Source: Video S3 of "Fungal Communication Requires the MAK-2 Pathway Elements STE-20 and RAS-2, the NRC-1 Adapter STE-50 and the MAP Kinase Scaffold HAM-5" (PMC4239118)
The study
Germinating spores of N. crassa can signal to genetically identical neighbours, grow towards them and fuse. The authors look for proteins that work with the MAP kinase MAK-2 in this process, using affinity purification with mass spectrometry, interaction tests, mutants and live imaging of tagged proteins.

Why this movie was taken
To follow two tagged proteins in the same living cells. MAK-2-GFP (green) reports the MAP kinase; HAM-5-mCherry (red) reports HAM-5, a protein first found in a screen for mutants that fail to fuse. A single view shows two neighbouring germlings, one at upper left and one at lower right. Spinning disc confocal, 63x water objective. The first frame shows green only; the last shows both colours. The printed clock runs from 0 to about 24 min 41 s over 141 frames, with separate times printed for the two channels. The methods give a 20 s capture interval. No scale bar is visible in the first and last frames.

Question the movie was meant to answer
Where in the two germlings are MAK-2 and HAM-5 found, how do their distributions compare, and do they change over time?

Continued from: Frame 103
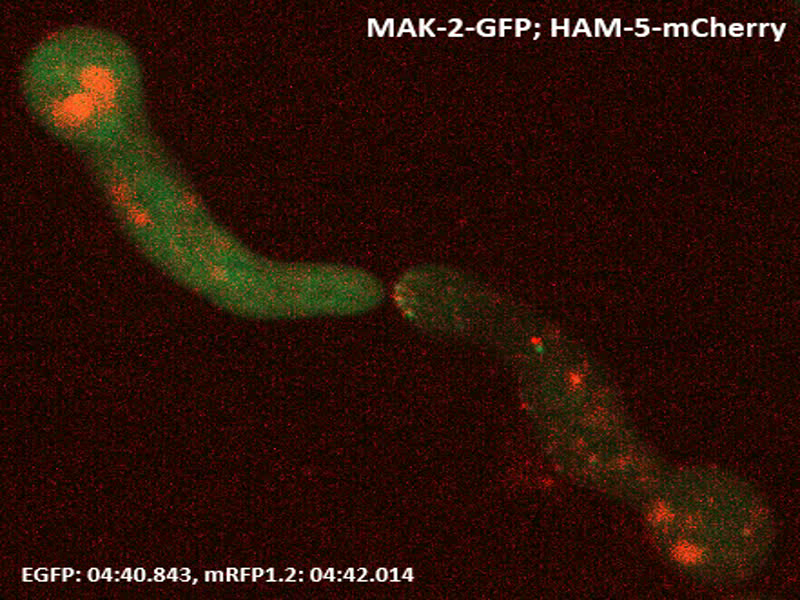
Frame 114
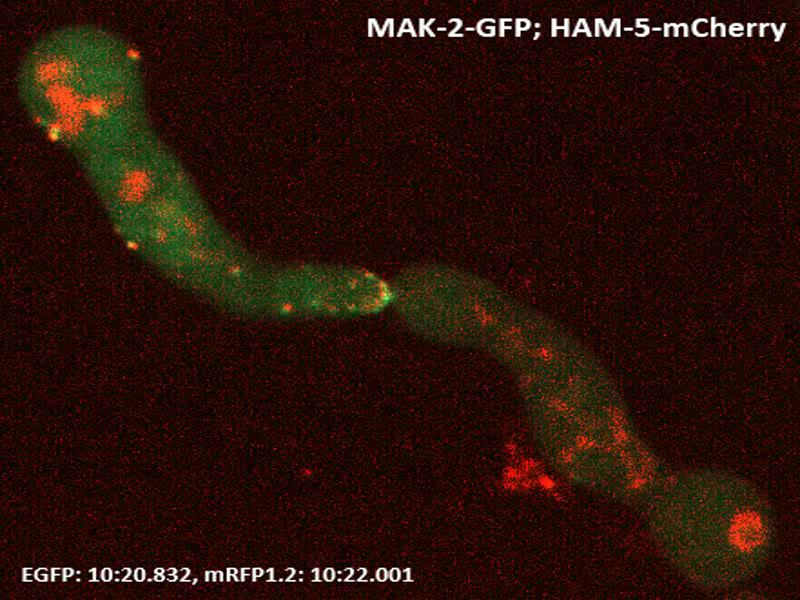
The turn passes from the partner back to the upper-left germling, and MAK-2 and HAM-5 make the switch together across tips that have just met. The gap closes at about 6:40, late in the partner's turn, so the upper-left cell's next recruitment is its first in contact. The partner holds its shared tip arc to about then while puncta multiply along its tube. By 7:40 the arc has faded, leaving a few late puncta as haze returns.

The upper-left cell is diffuse until about 6:40, then forms faint assemblies at 7:40 and many puncta carrying both proteins by 8:20, before its tip is strongly enriched. A crescent of both peaks near 9:20-10:00, while the spore's puncta are still bright. By 10:20 the crescent is breaking into clusters and the puncta have thinned out. My idea that puncta peak as the cap fails does not hold for this turn; they rise ahead of it.

As haze thins around these assemblies, rounded MAK-2 patches, probably nuclei, stand out without HAM-5. Complexes may therefore draw mainly on cytoplasmic MAK-2, leaving a nuclear pool that HAM-5 does not share.

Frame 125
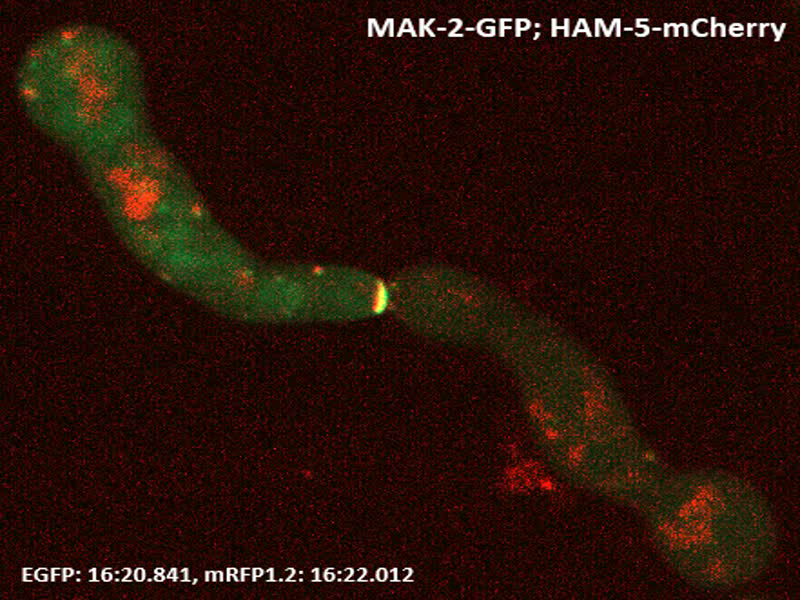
The two germlings pass the whole MAK-2/HAM-5 assembly across their closed contact and back within about 5 min, so the proteins stay together after the tips meet. The upper-left cell loses its last clusters and puncta by about 11:20. By 12:40 the partner has built an arc of both proteins bulging toward the upper-left cell, while puncta collect at its periphery. At 14:00 the junction brightens, but its ownership is unclear: the partner still has its puncta and the upper-left tube has almost none. By 15:20 the upper-left cell has new peripheral puncta and a bright crescent bulging toward the partner, which flattens into a compact plate by 16:20 as the partner's puncta fade.

Faint, probably nuclear MAK-2 patches are already visible in the upper-left tube while it lacks puncta. They sharpen later, probably because cytoplasmic MAK-2 is drawn into complexes, unmasking a steady nuclear pool. The plate's slight MAK-2/HAM-5 offset matches that of the puncta, so it need not mean layering. Cytoplasmic MAK-2 remains unequal, so there is no sign of fusion.

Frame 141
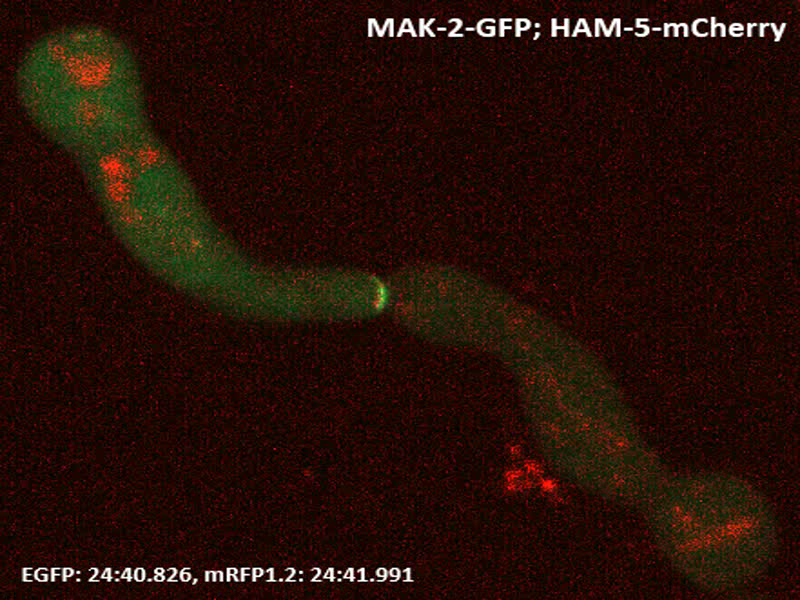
The germlings complete one more exchange of the whole MAK-2/HAM-5 assembly, and the movie ends with the upper-left cell taking its latest one apart. That cell's plate frays into clusters by 18:00 as its tube puncta vanish. By 19:00 to 20:40 the partner carries puncta, the junction is bright in both proteins, and the upper-left cell is nearly free of puncta. At 22:00 both cells hold shared puncta, so this handover overlaps more than the first. By 23:20 they remain mainly in the upper-left cell, whose crescent still carries both.

By 24:40 its puncta have dispersed and the thinned arc still carries both proteins. In the last minute HAM-5 there drops to about half and MAK-2 to about two-thirds, so HAM-5 may detach slightly faster, but the difference is small and earlier disassembly showed no such order. The arc's MAK-2-rich outer edge reflects a steady misalignment between the channels, which also displaces most puncta in one direction.

The step in cytoplasmic MAK-2 across the junction stays at about 1.7-fold, so the pair shows no sign of having fused.

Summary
Two genetically identical germlings grow tip to tip, taking turns assembling a MAK-2/HAM-5 complex at the facing tip. The three passes (MAK-2, HAM-5, overlay) replay one recording. The upper-left germling carries both proteins at its tip at 0-2 min, then releases them to the cytoplasm; the partner builds a weaker arc at 4:00-6:40, and the gap closes late in that turn. The upper-left cell's turn returns, peaking near 9:20-10:00. The exchange continues across the junction: partner at about 12:00, upper-left at 15:20-16:20, partner at 19:00-20:40, upper-left at 22:40-23:40. Each cell's turn recurs roughly every 6-9 min, close to the 8 min cycle reported elsewhere (PMC4238974). Shared puncta along tube and spore rise and fall with that cell's turn. HAM-5 haze moves oppositely: the upper-left tube has about half the partner's haze during its own turn and up to about twice during the partner's. This persists after a focus correction near 9 min, suggesting reversible assembly from a reusable pool. Cytoplasmic MAK-2 stays unequal to 24:40, so there is no sign of fusion. This rhythm probably lets identical cells alternate between sending and receiving.

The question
The movie answers the question clearly for the main pattern. MAK-2 and HAM-5 share the active tip and peripheral puncta, and both oscillate in opposite phase between the cells. The first frames of each pass (0:00 and 0:21) show both at the upper-left tip, 2:20 their joint dispersal, 4:40 and 12:00 the partner's turn, and 16:20 the upper-left plate. Their distributions are not identical: MAK-2 alone marks probable nuclei, and HAM-5-mCherry alone marks large, probably vacuolar bodies, which are not seen in the same study's HAM-5-GFP germlings. Whether they bind, which recruits the other, and whether they leave in a fixed order are not answered here; other work finds that they bind and that MAK-2 needs HAM-5 to form puncta (PMC4238974). This is one pair, with weak HAM-5 signal and focus drift at the partner's end before about 9 min.

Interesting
1. Shared puncta form far from the facing tip, clearest in the upper-left cell at 8:20, before its tip peaks. Signalling complexes may assemble cell-wide, perhaps to be delivered to the tip. The association is fairly certain, delivery is a guess. Fast single-punctum tracking, or photoconverting puncta and watching the tip, would test it.

2. Alternation continues for about 18 min after contact, and at 22:00 both cells hold puncta. Signalling may still be needed to localise wall remodelling before fusion. Persistence is well supported here; the purpose is uncertain. Inhibiting an analogue-sensitive MAK-2 after contact, with markers for wall remodelling and cytoplasmic mixing, would test it.

3. In the last minute the upper-left arc loses about half its HAM-5 but only about a third of its MAK-2. HAM-5 may detach slightly faster, conceivably after phosphorylation. Confidence is low: the difference is small, HAM-5 is dim, and earlier disassembly showed no order. Swapping fluorophores, imaging faster, and mutating candidate HAM-5 phosphosites would test it.

